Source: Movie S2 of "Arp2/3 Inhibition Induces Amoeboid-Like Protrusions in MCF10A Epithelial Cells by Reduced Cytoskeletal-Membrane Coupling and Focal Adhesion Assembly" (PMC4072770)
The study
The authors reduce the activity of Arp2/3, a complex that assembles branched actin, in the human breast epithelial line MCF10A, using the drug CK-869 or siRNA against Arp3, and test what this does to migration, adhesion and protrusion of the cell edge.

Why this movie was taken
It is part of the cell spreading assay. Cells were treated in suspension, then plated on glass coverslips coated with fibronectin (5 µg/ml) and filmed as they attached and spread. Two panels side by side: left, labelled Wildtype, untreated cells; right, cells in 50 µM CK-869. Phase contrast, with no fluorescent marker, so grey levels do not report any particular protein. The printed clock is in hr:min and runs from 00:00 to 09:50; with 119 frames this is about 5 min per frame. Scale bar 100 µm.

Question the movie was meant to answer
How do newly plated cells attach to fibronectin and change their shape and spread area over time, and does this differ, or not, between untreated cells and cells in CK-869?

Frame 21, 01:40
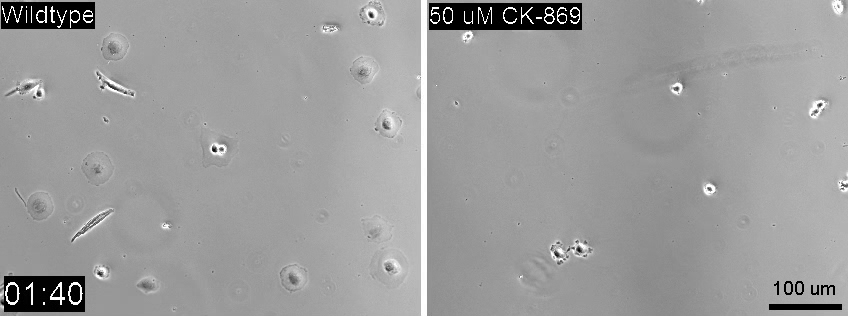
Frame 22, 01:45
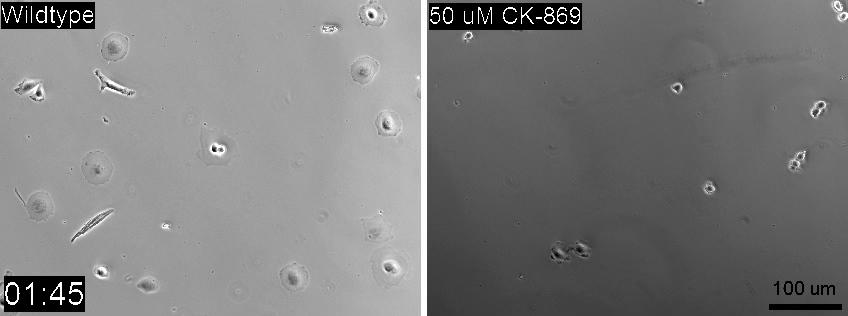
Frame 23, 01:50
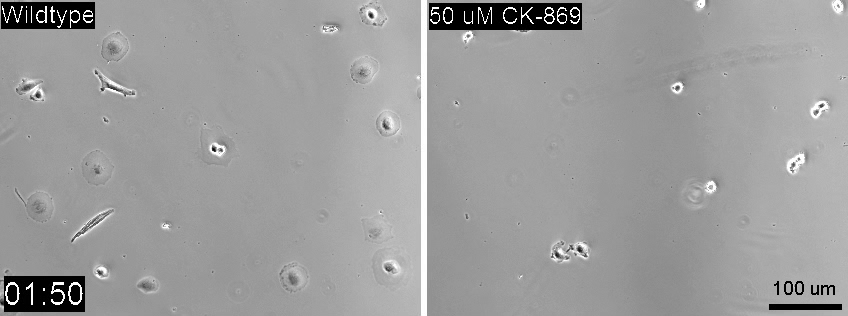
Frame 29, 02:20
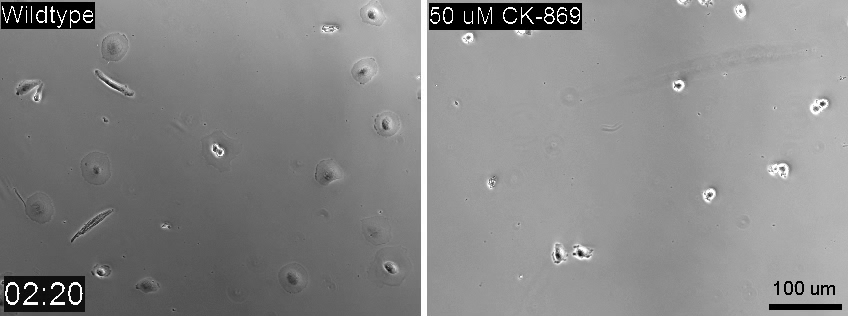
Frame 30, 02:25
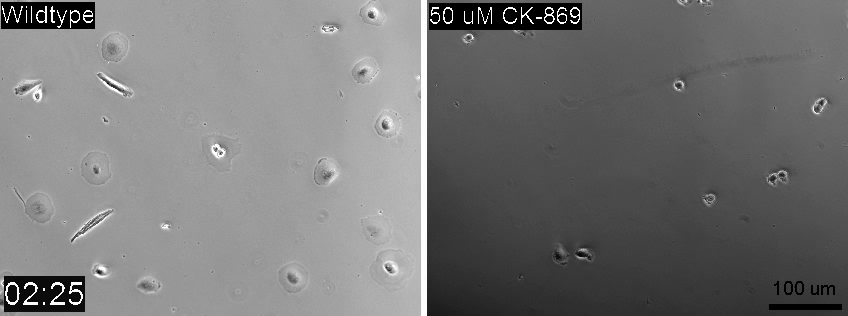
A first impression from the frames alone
A two-lobed body turns slowly in one direction on top of a flat, anchored lamella. Seen: the two bright lobes lie side by side at 01:40, are diagonal by 02:20, stacked by 03:45, tilted the other way by 05:50-06:10, side by side again by 06:25-06:40, then diagonal by 07:15-07:50 and nearly stacked by 09:30. If the lobes keep their identities, this is one clockwise turn of roughly 270 degrees over about 8 h, while the lamella stays in place and only reshapes its corners. Known: doublets and small groups of breast epithelial cells can rotate persistently in 3D culture or in confinement. Inference: an adherent cell, or the junction between two cells, may drive a rounded partner round by cortical flow. The notes record the two lobes but not their steady turning. The upper lobe changes appearance around 04:45-05:30, so the turn could be two shorter swings.

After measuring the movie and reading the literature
One cell pair slowly turns on anchored base
In one of two untreated breast epithelial cell pairs in this movie, a spread cell's body and the round cell stuck to it turned together by about 290 degrees in 8.5 hours, while the thin skirt beneath them did not follow most of the turn.

This is one pair in one film: 1 of 2 untreated pairs turns; the other separates. The tests that would settle the cause (labels, viability, blebbistatin) cannot be done on it.

The cell in the centre of the untreated panel is not one cell with two bumps. When filming starts there is a spreading cell with a dark body and, beside it, a separate round bright cell. Over the first hour and a quarter the spread cell makes a broad thin lamella and the round one stays attached, with little turning. From about 01:20 the spread cell's body becomes taller and the two form a figure of eight.

That figure then turns clockwise on screen until the end. The fitted long axis gives +290 degrees from frame 17 to 119, about 34 degrees per hour, with 79 forward and 23 backward steps; a refit gives +289, and polar matching of the body +234 to +256. A drug-treated two-lobed body measured in the same way covers the same path, 421 degrees, but swings back and forth to a net of -25. Drift is about a pixel. The reader's description is right, and two opposite swings are excluded. One correction: one lobe most likely is the spread cell's own body. Lobe contrast is lost around frames 36-44 and 72-86, where identity rests on smooth movement.

The lamella follows little of this. It sums to only about +28 degrees, but most of that falls in frames 53-73, and its reshaping lowers the match, so "mostly anchored" is as far as I go.

None of five drug-treated contacts turns persistently, one of them judged only by eye. They are not matched controls, because drug cells barely spread, so no effect of Arp2/3 can be claimed. Sampled frames of three other movies offer no comparable pair.

The paper uses this movie for spreading, retraction and adhesion; I found nothing on turning pairs in its text, Figure 3 or Figure 6. Rotating pairs are well known. The nearest case is breast cancer doublets on an open surface, which rotate almost always and about five times faster; micropatterned pairs rotate too. What is left as new is the asymmetry, one round partner and one anchored one, seen once.

I commit to slow doublet rotation of a known kind, about 60% likely. Passive carrying, early cell-in-cell entry and chance persistence remain open. Nothing in the images tests cortical flow, so the proposed motor cannot be judged. Two-colour nuclear and membrane labels over many pairs, with and without blebbistatin, would decide.

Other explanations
1. Passive carrying: a rounded, perhaps dying, cell is moved as the spread cell shifts its nucleus and reshapes its edge. For: the partner never spreads in 10 h, and the lamella itself turns about +25-36 deg during frames 53-73. Against: the body turns about 290 deg, far more than the lamella. About 20%.
2. Early cell-in-cell (entosis): one lobe becomes crescent-like at frames 56-68 and elongated at 88-98. For: entosis occurs in MCF10A; inner cells can live for hours and some are released. Against: two equal lobes return (frames 72-84, 108-119) and no closed vacuole is resolved. About 10%; it could coexist with rotation.
3. Chance: rotational wandering of one pair that happened to keep its sign. Other pairs in the film do wander, and hourly steps give P = 0.016 after selection. About 5%.
4. One cell with two bulges, or a stalled division: about 3%; two separate bodies are seen at landing.
5. Drift, focus or an unseen lobe swap: about 2%; drift is about 1 px and two methods agree.

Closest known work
Nearest: PMC8491951 (opened): unconfined MDA-MB-231 doublets on 2D almost invariably rotate, about 7 turns in 900 min, with intermittent reversals. Same: unconfined breast-line pair, persistent turning. Differs: both cells crawl and swap positions, and turning is about five times faster (about 170 deg/h by my arithmetic, against 34). Left as new: only the asymmetry, one rounded partner turning with the body of one spread cell whose lamella mostly stays, seen once.
PMC4824460 (opened): cell pairs on square or circular micropatterns take a Yin-Yang shape and rotate persistently. Differs: confined.
PMC9943890 (opened): collective rotation of unconfined T84 colonies. Differs: multicellular.
PMC12714399 (opened): rotational collective migration in acinar structures, linked to strong cell-cell adhesion. Differs: 3D clusters.
PMC9102690 (opened): entosis review covering MCF10A; keyword search returned no passage on rotation.
PMC4686989 (listing only): model of coherent rotation under confinement.
Searches covered open PMC titles and abstracts only, so absence is weak evidence.

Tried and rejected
- First crop montage missed the body; replaced by a check.
- First lamella profile caught fixed debris and the single-frame edge correlation was pinned by static background; replaced by a background-subtracted version with a control.
- First CK-869 tracks used wrong start coordinates, and the script then crashed; repeated in a check. The long axis track of the upper-left pair was noisy (path 544), so the two-centre angle was used.
- A tracker of the round cell's bearing about the spread cell failed its own control: on the central pair it gave net +15 deg, path 2480. Its numbers for pair A and the bottom cell are discarded; those were judged by eye. The bottom CK-869 cell is left out of the count because it is unclear whether it is a pair.
- Two opposite swings in the central pair: rejected, all sub-windows turn clockwise.
- Searches for nuclear and entotic-cell rotation gave no direct match.

